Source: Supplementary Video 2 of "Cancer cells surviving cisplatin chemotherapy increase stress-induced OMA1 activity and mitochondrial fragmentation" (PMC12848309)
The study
The authors treat PC3 human prostate cancer cells with cisplatin (6 µM, 72 h), remove the drug, culture the survivors for 10 days, and compare their mitochondrial shape, dynamics and function with those of untreated PC3 cells.

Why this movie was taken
It is one of four time-lapse videos used to follow mitochondrial fission and fusion in untreated cells and in cells 10 days after drug removal. The caption does not say which group this is; from the size of the cells it is probably untreated cells, but this is unsure. Live cells are stained with MitoTracker Green, which labels mitochondria, shown here in greyscale. Single panel, several cells in view; 2D Airyscan super-resolution images, 63× oil objective, background subtracted, at 37 °C. One frame every 30 s; printed clock (min:s) runs from 00:00 to 14:30. Scale bar 10 µm.

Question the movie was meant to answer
How often do mitochondria divide and fuse in these cells, and how does this compare between the two groups?

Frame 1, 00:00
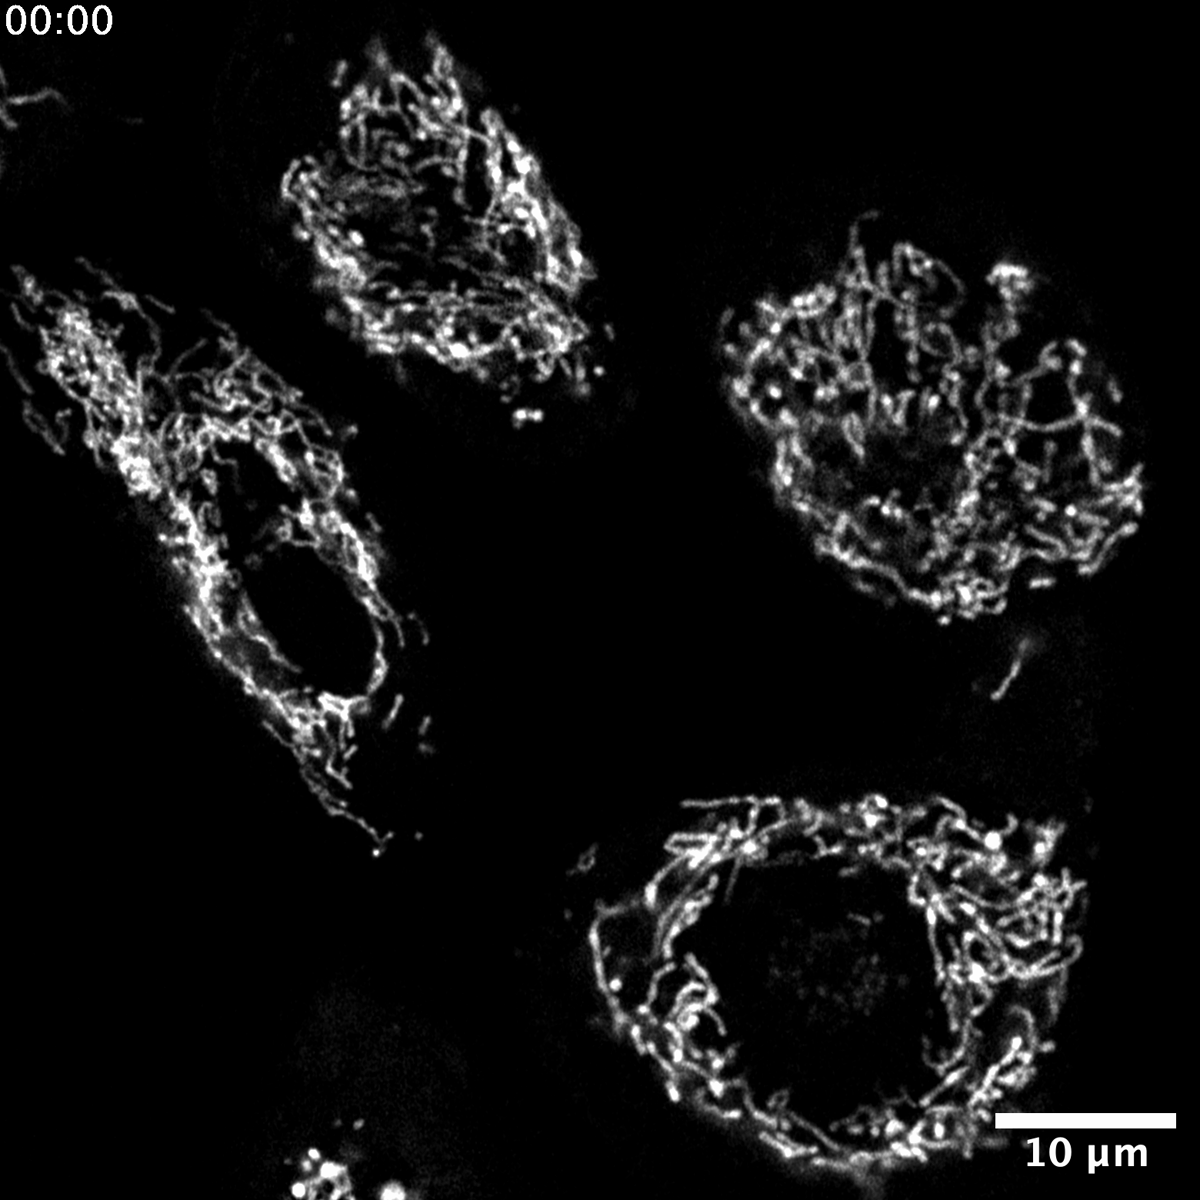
These prostate cancer cells each carry a mitochondrial population that they continually remodel. In mammalian cells generally, the GTPase DRP1 constricts and cuts tubules, often where the ER and actin wrap them. Mitofusins join outer membranes and OPA1 joins inner ones, so matrix contents and mtDNA can mix, while motors on microtubules pull tubules apart or bring their tips together. The movie asks how often those cuts and joins occur, and whether cells that outlive cisplatin strike a different balance; which group these cells belong to is not certain.

At the start, fusion and fission appear balanced toward connection: MitoTracker Green shows mostly long, winding, often branched tubules, with shorter rods and dots among them. The mitochondria crowd around the unstained nuclei, forming a ring in the large lower cell and gathering toward one end of the elongated cell. A lone rod lies between the two right-hand cells, probably in a thin cell margin that the dye does not reveal. The partial cell at the bottom edge differs, holding bright round bodies that may be fragmented or swollen mitochondria, perhaps from stress.

One frame cannot give rates, and in a single optical plane crossing tubules can mimic junctions, while tubules leaving focus can mimic breaks.

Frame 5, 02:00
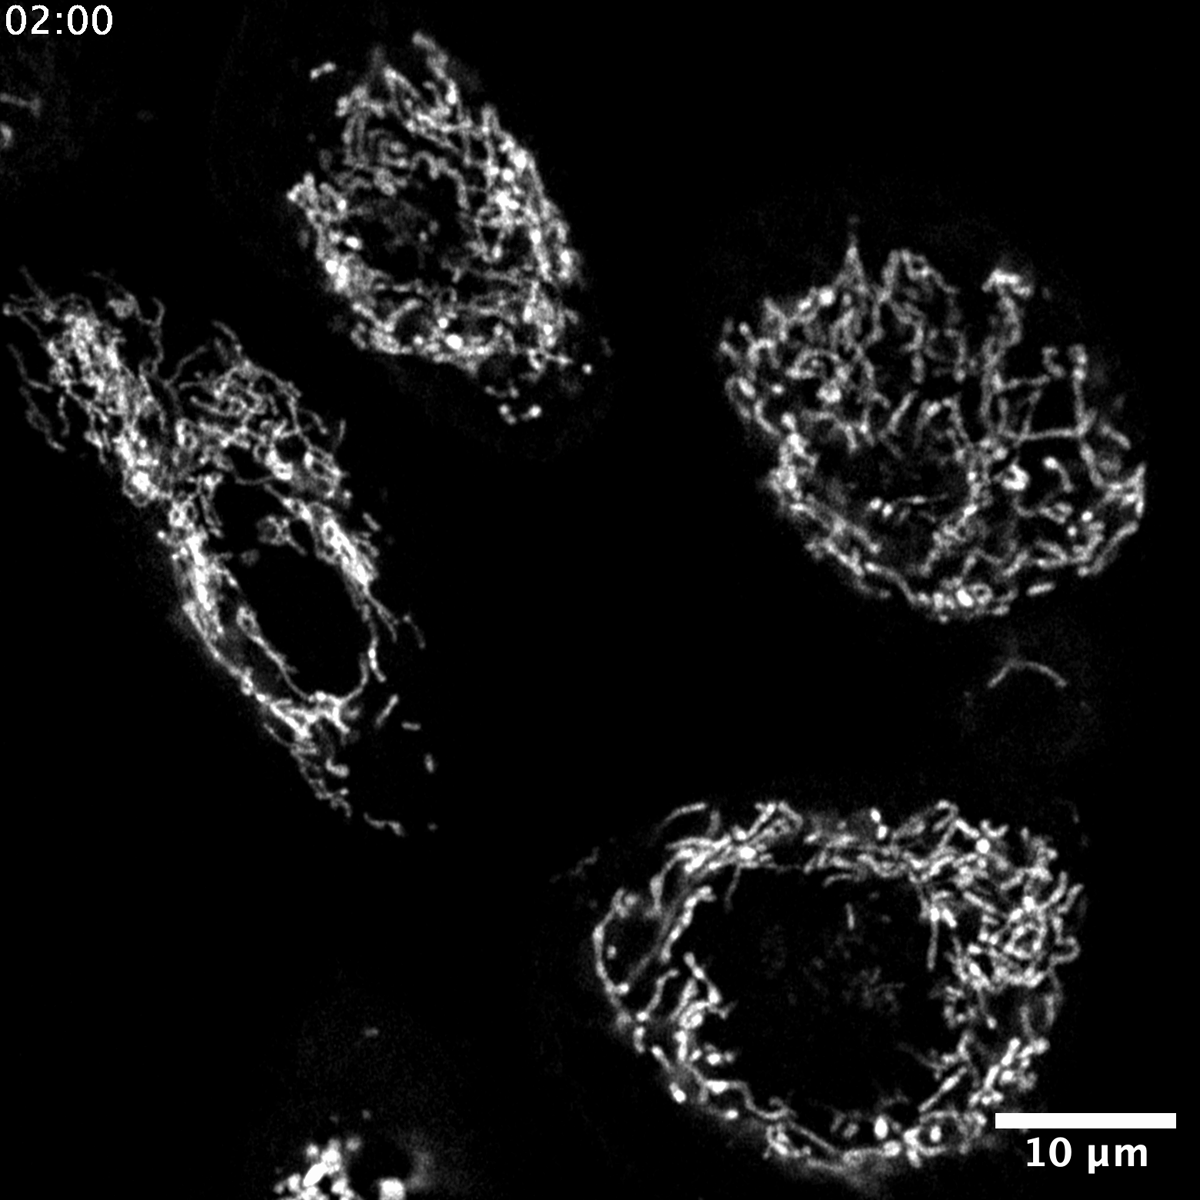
The cells remodel their mitochondria within a minute, and links form and part on different sides of the same nucleus. In the elongated cell, a slender tubule grows across the gap above the nucleus, reaches the opposite side by about 01:30 and spans it as a bowed bridge at 02:00. Microtubule motors probably pull it out; in other cells KIF5B draws such thin tubules [PMC7478960]. Without a matrix marker passing across, fusion is unproven. A branch that had reached into the same gap withdraws and curls into a loop, so some contacts are brief.

On one nuclear rim, the tubule joined to the narrow-end cluster parts from it between 00:30 and 01:00, leaving ends in view on both sides, a good candidate fission. On the opposite rim, a tubule that stopped short reaches the same cluster by 01:00–01:30. At the narrow tip, the long tubule separates into two pieces at 01:30 that both stay visible, which also fits fission. In the right-hand cell, a branched junction persists as its neighbours rearrange.

The lone rod gains a second arm at 01:00, making an arch; its blurred end suggests an arm entering the plane more than bending. A faint rounded glow suggests a mostly out-of-plane cell or bleb.

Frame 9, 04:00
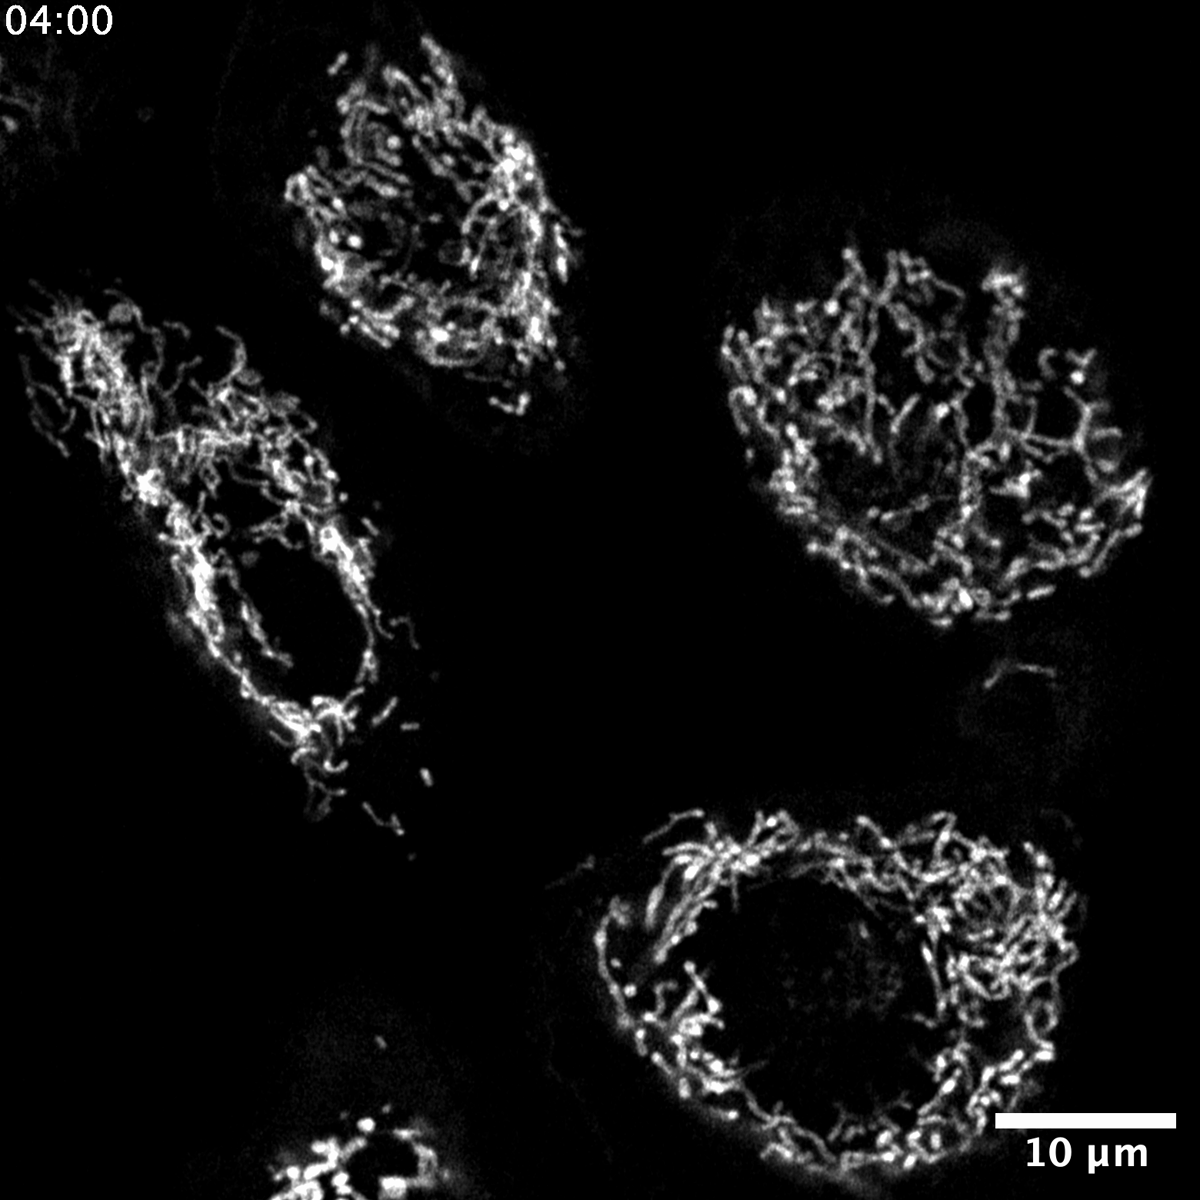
The mitochondria keep changing partners in these cells without the network tipping toward fragments or toward one continuous web. In the elongated cell, the bridge at the top of the gap above the nucleus stays continuous from 02:00 to 04:00 while both its ends shift, so this contact is more than a passing touch and may be a fused tubule or a firm tether. The inner tubule along the nucleus behaves differently: it is joined to the narrow-end cluster until 03:00, then loses that link by 03:30 and draws back with a free tip. Its tip stays sharp, so DRP1-driven fission or a contact that let go explains this better than a tubule slipping out of the optical plane.

The right-hand cell keeps its branched junction for two more minutes while the arms shift around it, strengthening the case for a fused branch under changing tension, probably from motors or cytoskeletal motion.

The lone mitochondrion flattens and kinks yet stays in one piece, so bending alone has not led to a cut.

In the partial cell, short, beaded mitochondria now ring an unstained space, possibly the nucleus. Some earlier "round bodies" may therefore have been mitochondria only partly in view, which weakens the stress reading.

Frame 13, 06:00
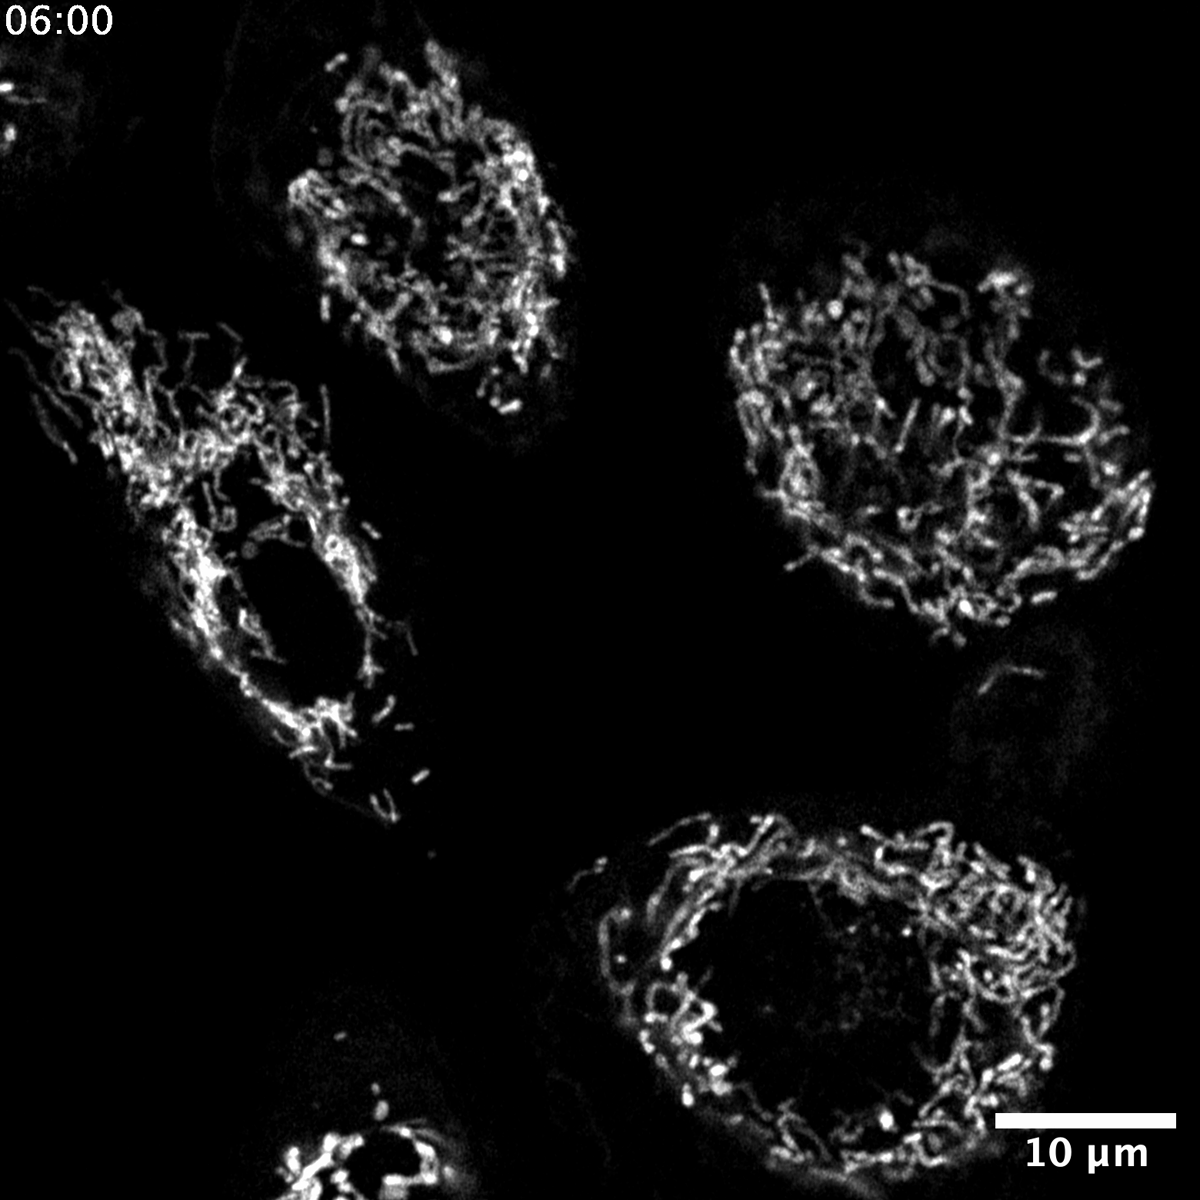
The elongated cell loses a bridge that had joined the two sides of the gap above its nucleus for at least three minutes. The tubule is still continuous at 05:00; by 05:30 its middle is gone, a stump projects from the far side and a short tubule hangs on the near side, with a clear gap of about half a micrometre between them. With both remnants in focus, DRP1-driven fission or the release of a tether fits better than loss of focus. By 06:00 a straight tubule about 3.5 µm long lies along the flank, absent 30 s earlier. Kinesin could extend one that fast, but its far end is blurred, so it may have tilted into the plane.

At the narrow end, the rim tubule that parted from the cluster at 01:00 still stops just short of it. The piece that separated from the tip by 01:30 has folded into a hairpin, and by 05:30 a thin thread reaches it from the network again. This is a candidate rejoining, unproven.

The right-hand cell keeps its main branch, but long central tubules give way to short pieces. Tubules also newly cross the upper cell's centre, so changing depth probably explains much of this, rather than a burst of fission. The lone mitochondrion stays in one piece.

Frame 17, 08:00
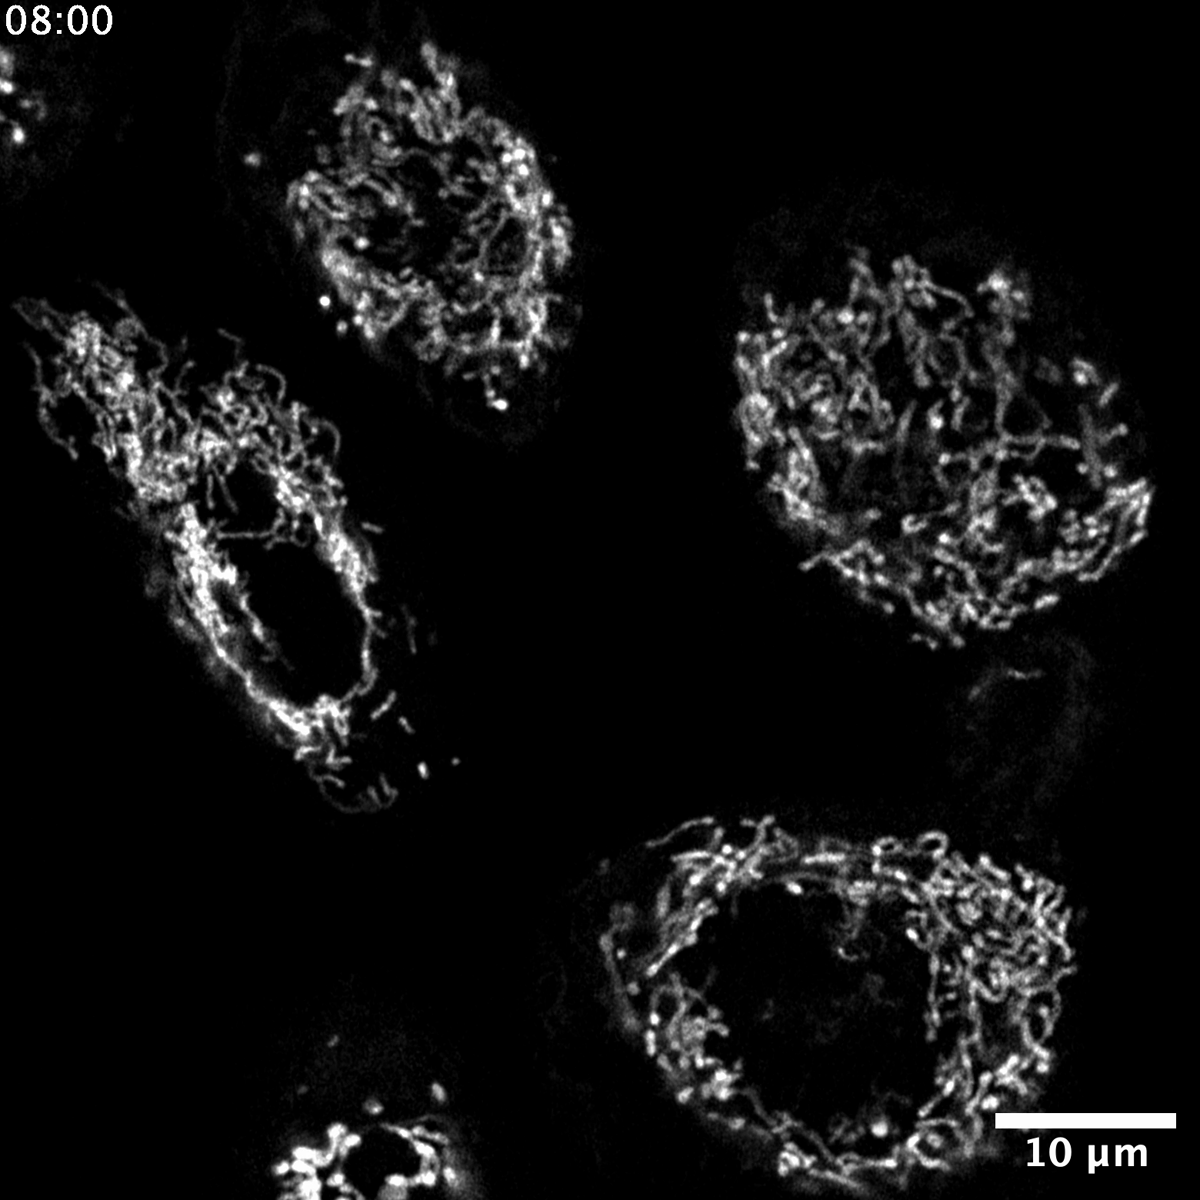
The elongated cell builds a second bridge across the gap above its nucleus, lower than the one it lost. At 06:30 tubules from the two sides meet, by 07:00 they read as one continuous thread, and at 08:00 it is taut while both ends rearrange. Ninety seconds of contact under movement fits fusion or a firm tether better than a chance touch, though only matrix exchange would prove fusion.

On the nuclear rim, the tubule that had stopped just short of the narrow-end cluster since early in the recording rejoins it by 07:30. Both ends had stayed in view across the gap, so parting followed by rejoining, by fission and then fusion or by contact, is more likely than a dip out of focus. The flank tubule lasts through 07:30, then gives way to an arch, favouring a flexible tubule over a fleeting tilt into the plane.

In the upper cell, a marginal rod is replaced by bright dots, perhaps rounding, fission or rods seen end-on. In the right-hand cell, the main branch stays joined at its inner end, but its outer end becomes a free, blunt tip by 08:00. That fits fission, although its partner tubule blurs at the same time and may be leaving the plane. One arm of the lone mitochondrion fades without a visible cut, probably leaving focus.

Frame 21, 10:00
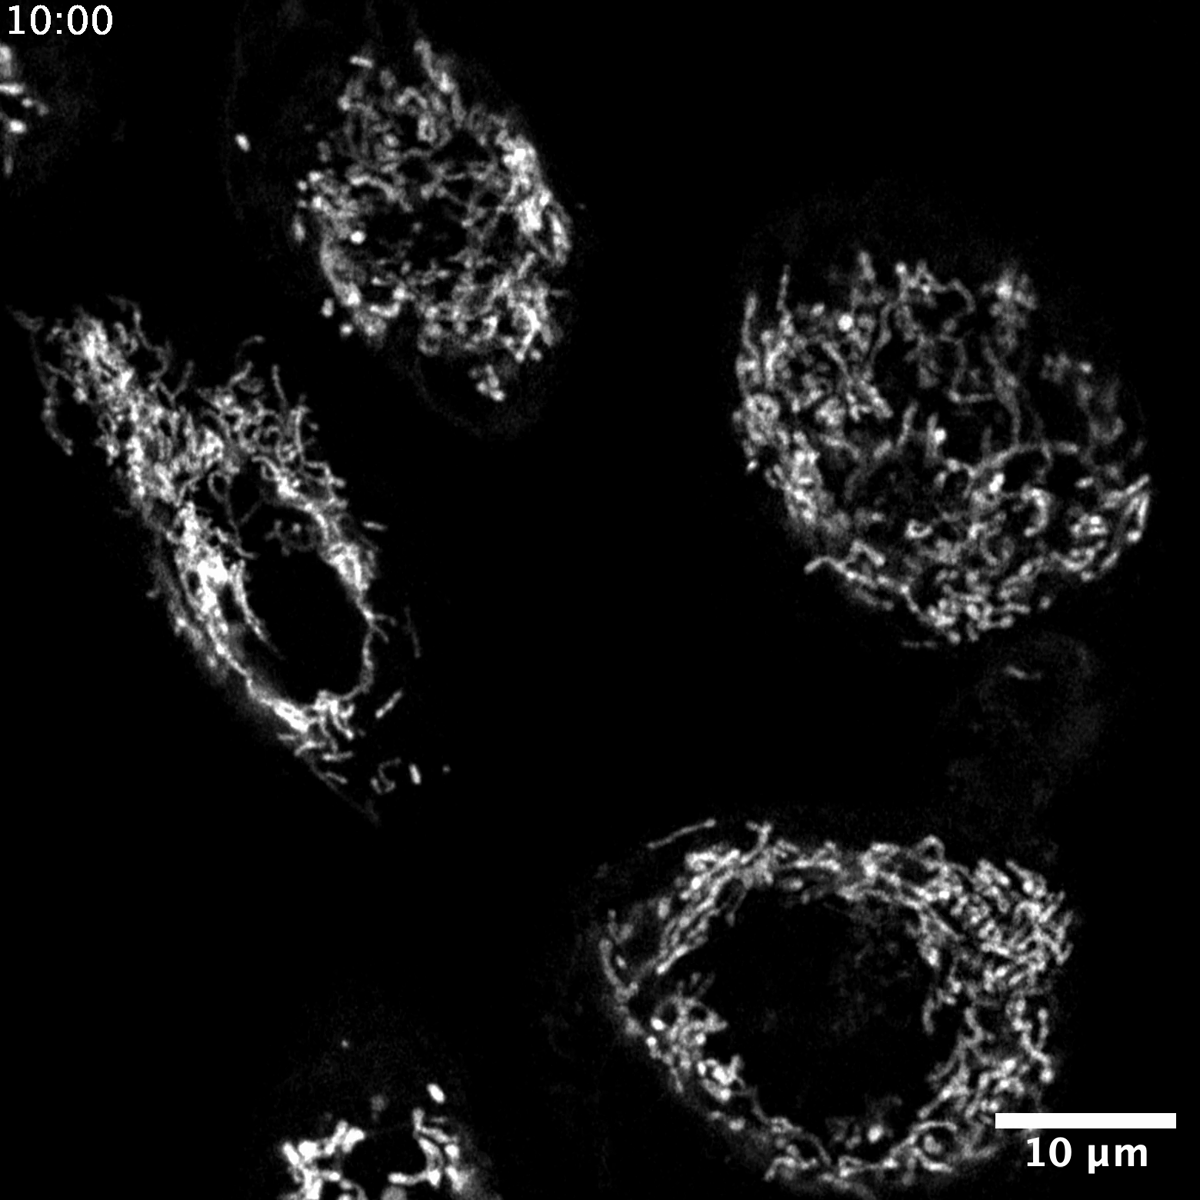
The elongated cell gives up its second bridge above the nucleus, so a contact lasting roughly three minutes was still reversible. The bridge is taut at 08:00, slackens and waves by 09:00, thins at its middle by 09:30 and has parted by 10:00, when one stump lies back against the near side and the far side has curled up. Because both remnants stay in view, loss of focus is a weaker explanation; DRP1-driven fission or release of a tether fits better. The slackening argues against simple snapping under tension. In other cells, thin tubules pulled from mitochondria may be cut with DRP1's help or draw back [PMC10998583]. By 10:00 two more thin tubules, one from the network above and one from the far side, converge on the near-side stump, perhaps a new contact.

The nuclear-rim tubule keeps its connection to the narrow-end cluster, so that link looks more stable.

In the upper cell, a short rod reappears at 08:30 where the marginal dots lay, which favours tilting over fission there. In the right-hand cell, the main branch bends into an arch, joined at its inner end while its outer tip stays free. The large lower cell's visible pieces now average about a fifth shorter than in the first two minutes, by fission or changing depth; the elongated cell's have shortened less.

